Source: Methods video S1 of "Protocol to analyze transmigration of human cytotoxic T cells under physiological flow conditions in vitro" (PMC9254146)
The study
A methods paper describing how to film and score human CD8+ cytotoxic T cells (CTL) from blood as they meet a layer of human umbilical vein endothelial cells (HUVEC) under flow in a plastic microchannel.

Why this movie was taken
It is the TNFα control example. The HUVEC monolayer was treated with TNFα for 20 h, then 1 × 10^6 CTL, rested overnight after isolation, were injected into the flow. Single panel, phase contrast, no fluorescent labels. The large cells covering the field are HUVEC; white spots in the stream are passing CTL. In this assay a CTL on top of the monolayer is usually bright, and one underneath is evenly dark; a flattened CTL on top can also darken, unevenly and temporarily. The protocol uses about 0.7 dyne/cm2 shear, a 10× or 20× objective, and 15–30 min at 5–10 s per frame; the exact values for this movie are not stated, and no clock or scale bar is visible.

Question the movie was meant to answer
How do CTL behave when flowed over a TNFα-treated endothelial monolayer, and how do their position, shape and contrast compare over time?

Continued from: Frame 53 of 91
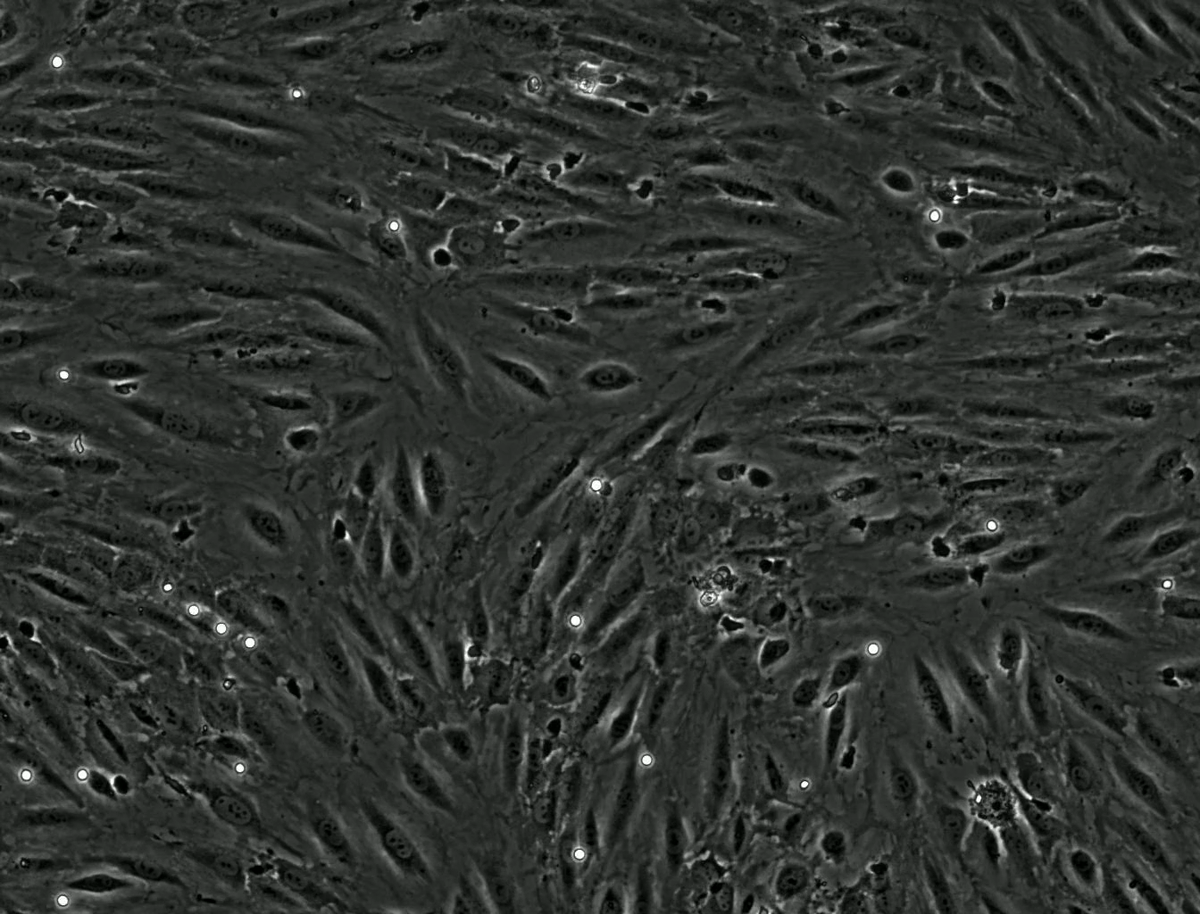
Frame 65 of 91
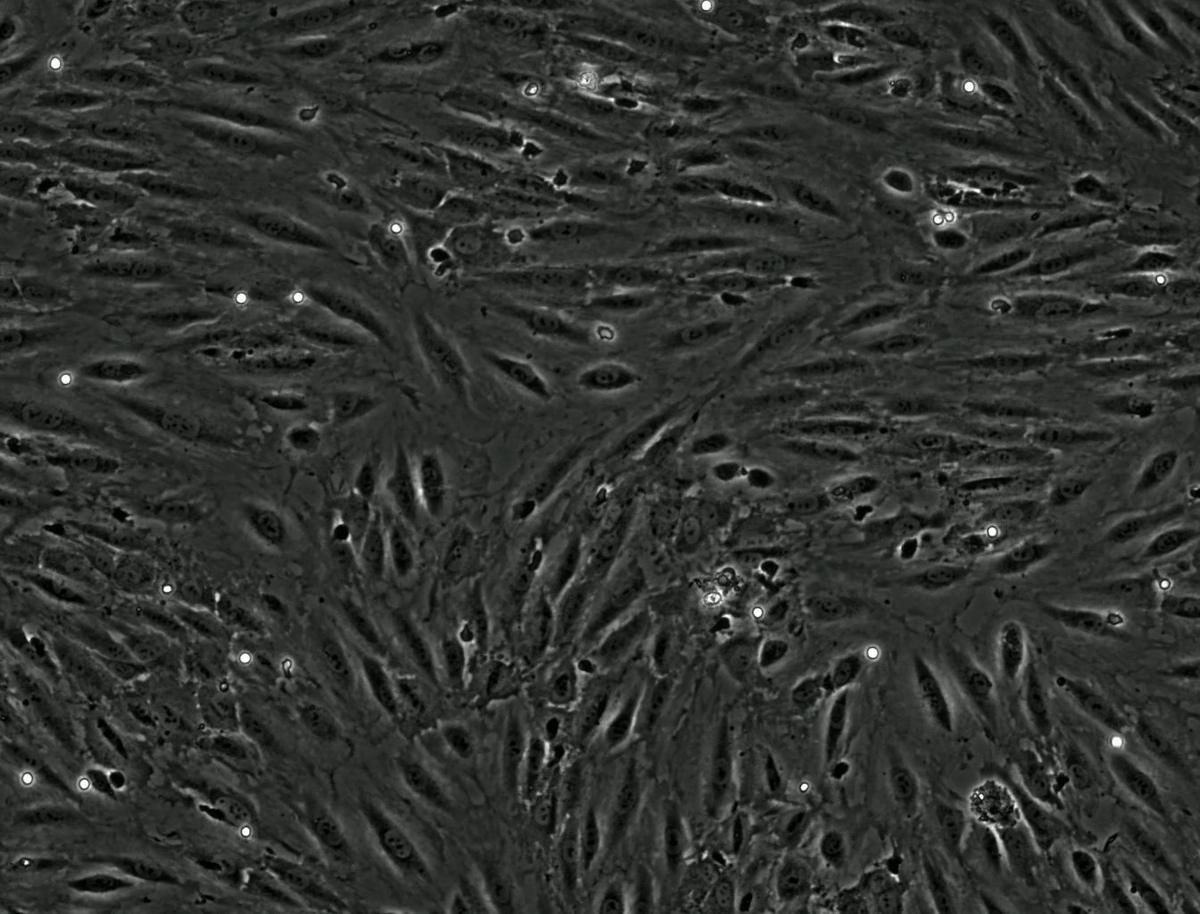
CTL continue to probe the endothelium in cycles, and even darkness that lasts for tens of frames now proves reversible. The crawler above the isolated HUVEC, dark throughout its long journey, came back to the open area, showed a bright spot inside its dark body, was outlined one frame later and then rounded into a bright sphere before flattening again. It either lay flattened on top or returned from beneath the sheet. At the fan's upper right, a long-dark CTL also became pale and outlined; a round CTL that touched it briefly had left within a frame. On the lower left, a small dark body gave way to a bright round cell, then an outlined one, most simply by contraction. I should therefore give less weight to darkness alone, whether the cell is still or moving.

Other dark cells have not reversed. One moved steadily two to three diameters along a spindle HUVEC at the fan's edge, probably crawling beneath it. Another, among the fan's left HUVEC, stayed dark while changing shape in place.

Adhesion remains graded: a lower-left round CTL crept, then slid several diameters, probably downstream as bonds broke and re-formed.

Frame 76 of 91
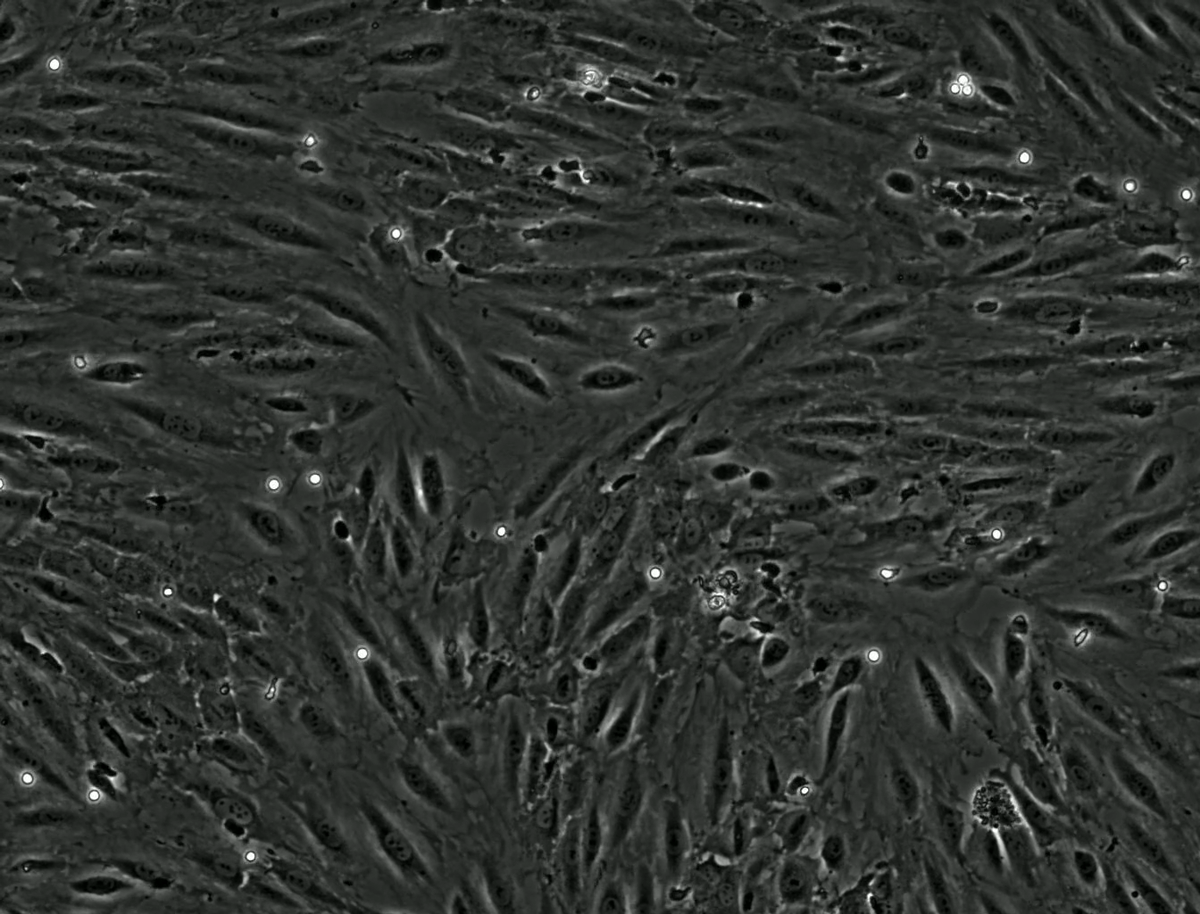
CTL remain motile on the endothelium, and two of my better crossing candidates turned bright. The dark CTL at the fan's edge, apparently the one I had placed beneath a spindle HUVEC, stayed dark and nearly still, then was replaced within about two frames by a bright body, outlined and then round. Right of the fan, a CTL that had crawled while dark showed bright spots inside its body, then became a bright, pointed cell within about three frames. Both either contracted on top or came back through the sheet, so darkness plus movement is not proof of crossing.

Other candidates persist: a neighbour further into the fan moved about one diameter while dark, and one among the left HUVEC changed shape in place. Another lost most of its bright edge, elongated and advanced along a spindle HUVEC.

Two outlined CTL steer independently. The crawler in the open area moved about three diameters across the flow, while one at the right first crept against the flow, rounded up, then moved about three diameters back. Drag cannot explain both, so actin and integrins probably drive them.

At the upper right, round CTL gathered around a held one into a tight cluster, fitting T cell–T cell capture or an adhesive patch. Smooth pale patches in the HUVEC sheet have widened, perhaps as junctions loosen.

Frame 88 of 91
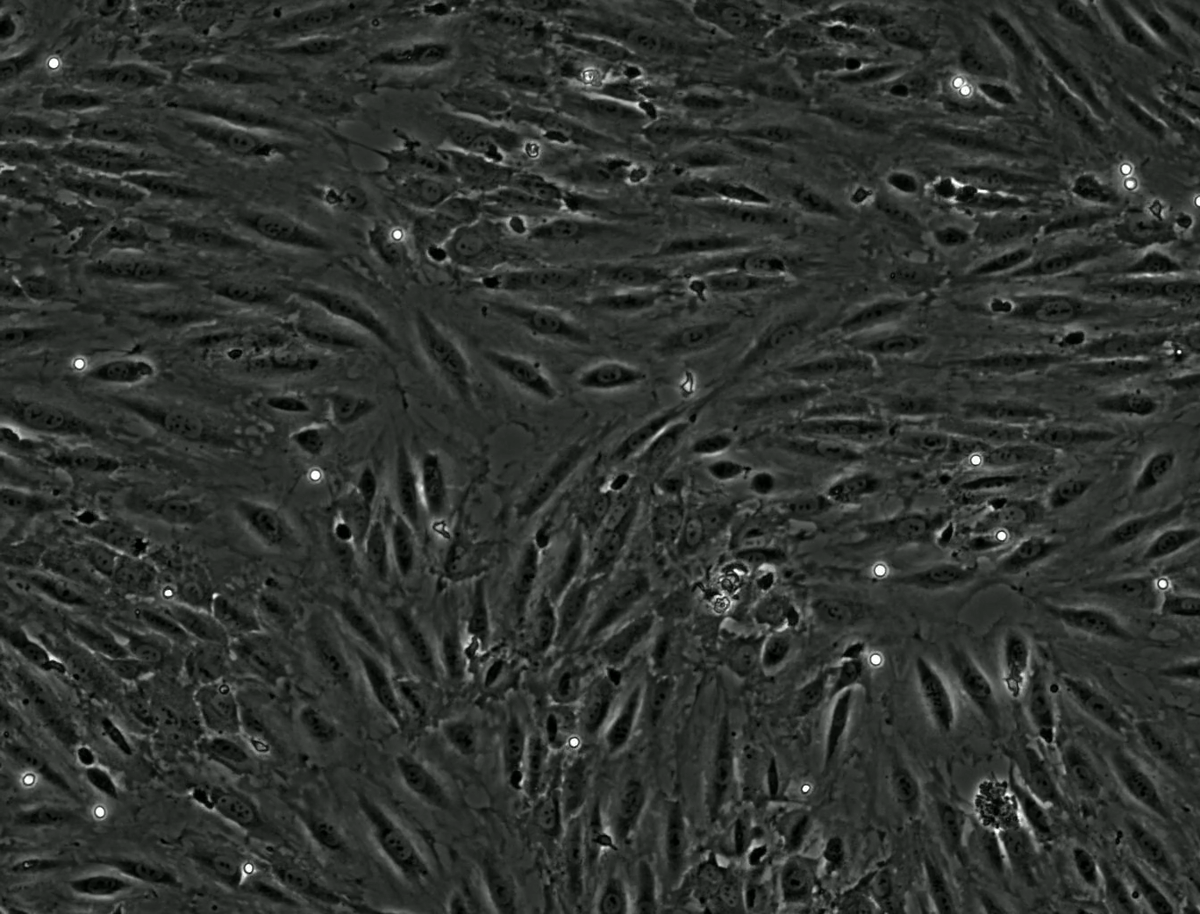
CTL are still crawling actively over the endothelium late in the movie, and darkening again proves partly reversible. At the fan's edge, the bright round CTL flattened into an outline within a few frames, then crawled about four diameters away. Its darker phase midway was temporary, fitting thinning on top. The outlined cell in the open area advanced, contracted to a compact bright body, then re-spread and turned sideways, so contraction can accompany steering, probably through actin and integrins.

In the upper left, two neighbours diverged. The bright one darkened and moved off while dark, perhaps entering beneath the sheet; the darker one became pale and outlined, so it probably stayed on top. Better crossing evidence comes from a pair beside a pale HUVEC: both stayed dark, and one travelled about two diameters.

The upper-right cluster shrank to two cells, so contact there gave only some members lasting hold. The endothelium itself is now opening: in the upper left, smooth pale areas joined into a wide patch crossed by thin strands, which looks like HUVEC margins pulling apart and leaving retraction fibres. In other work, TNFα makes HUVEC junctions cycle between gaps and resealing lamellipodia (PMC12454053). No CTL is clearly using this opening.

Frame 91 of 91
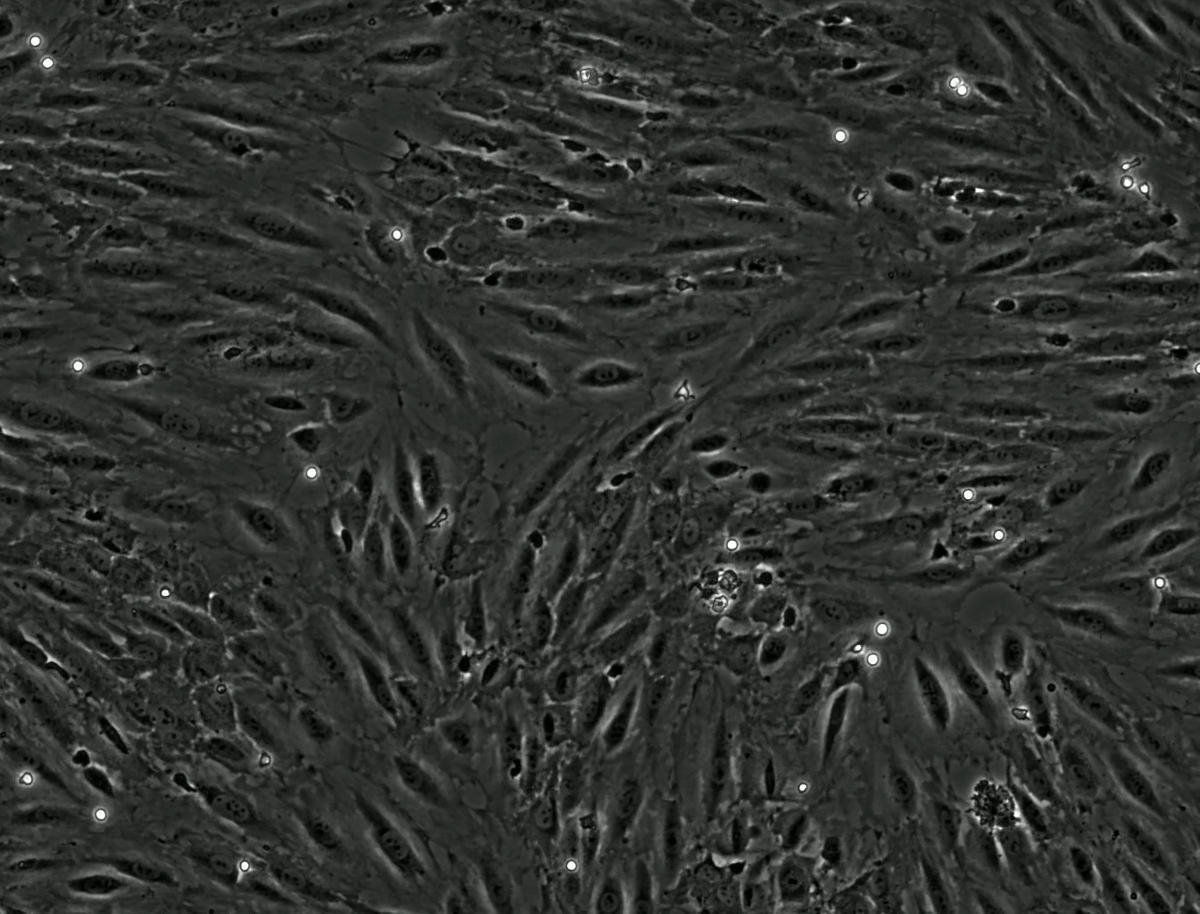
The TNFα-treated endothelium ends the movie still catching and activating sliding CTL, with crossing probable for some but not proven. A loosely held round CTL slid slowly, jumped several diameters, then nearly stopped beside a held one. It is the cell right of the fan that had crawled while dark and then brightened, so it is now plainly on the flow side. Another made a longer jump within the fan and also braked, as expected if bonds broke and re-formed.

At the upper right, one member of a round pair became a drawn-out outline within a single frame, probably through actin remodelling. A crawler at the lower right left its HUVEC, moving about two diameters in the direction those loose cells slid, so drag may have helped it.

Darkening stays ambiguous: beside the held CTL, a dark body regained a compact bright form within about two frames, by contraction on top or re-emergence. By contrast, a dark cell at right-centre shifted about one diameter and compacted without brightening, consistent with migration beneath the sheet. The strand-crossed opening in the upper-left HUVEC has widened a little more, so the sheet is loosening locally.

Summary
The TNFα-treated HUVEC braked, held and activated CTL, and probably let some cross. No clock is shown, so times are frame numbers. CTL streamed past in frame 1, with about twenty already caught. Streaks thinned by frame 6 and were rare after about frame 12, so many late "landings" are probably held cells that slid and re-stuck. Sliding cells moved in one direction, taken as downstream.

Arrested CTL first spread at frames 2–7, flattening and contracting in cycles by frame 15. Some crawled against the flow (8–24) or across it (42–53). Persistently dark cells appeared from frame 8, and some moved while dark. By frame 53 many CTL were dark, yet round ones persisted to frame 91.

In other work, selectins and VCAM-1 slow lymphocytes, chemokine activates their integrins, and LFA-1 on ICAM-1 supports upstream crawling, shown for CD4 T cells (PMC6527389). These molecules were not visible here. Most of the HUVEC sheet stayed intact, but smooth pale patches opened in it.

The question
Partly answered. CTL arrest as bright spheres on the endothelium, flatten into irregular outlines, crawl, and often darken within a few frames. Many go through a half-bright stage, as in the paper's transcellular example movie, and some then stay dark for tens of frames while changing shape or moving. Behaviour varied: some slid away and others stayed round.

Position is the weak point. Besides many brief reversals, at least three cells that had travelled several diameters while dark became pale or bright: one by frame 24, the crawler above the isolated HUVEC (dark 23–61, bright sphere by 66), and one right of the fan (dark 49–69, then round, then swept downstream at 88–91). The paper's own example of flattened, uncrossed CTL also shows darkening that reverses, while re-emergence is the other possibility. Crossing is therefore probable for some CTL, but its frequency is not established. Without an untreated layer, this movie cannot show TNFα's effect.

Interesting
1. Some CTL adhere for most of the movie without spreading, such as round cells at the lower left in frames 15, 53 and 91. They may lack chemokine response or be less differentiated, or be dying. Persistence is fairly certain, the cause is not. Test with CCR7/CD45RA and viability labels, activated-LFA-1 antibody, and pertussis toxin.

2. Long-dark CTL re-brightened through a dark body with a bright spot, the half-bright stage in reverse. They may have lain flat on top, or entered and come back out. The reversals are certain, the route is not. Test with a fluorescent CTL label, an apical-only antibody pulse, and confocal sections.

3. Smooth, sharply bounded patches opened in the HUVEC sheet: beside the fan from about frame 24, at right-centre from about 55, and widely in the upper left by 88–91, where thin strands cross the opening. Gaps with retraction fibres are likely there, thin margins possible elsewhere. TNFα alone can cause gap cycling in HUVEC (PMC12454053), so CTL need not be the cause. Test with live VE-cadherin and membrane labels, with and without CTL.

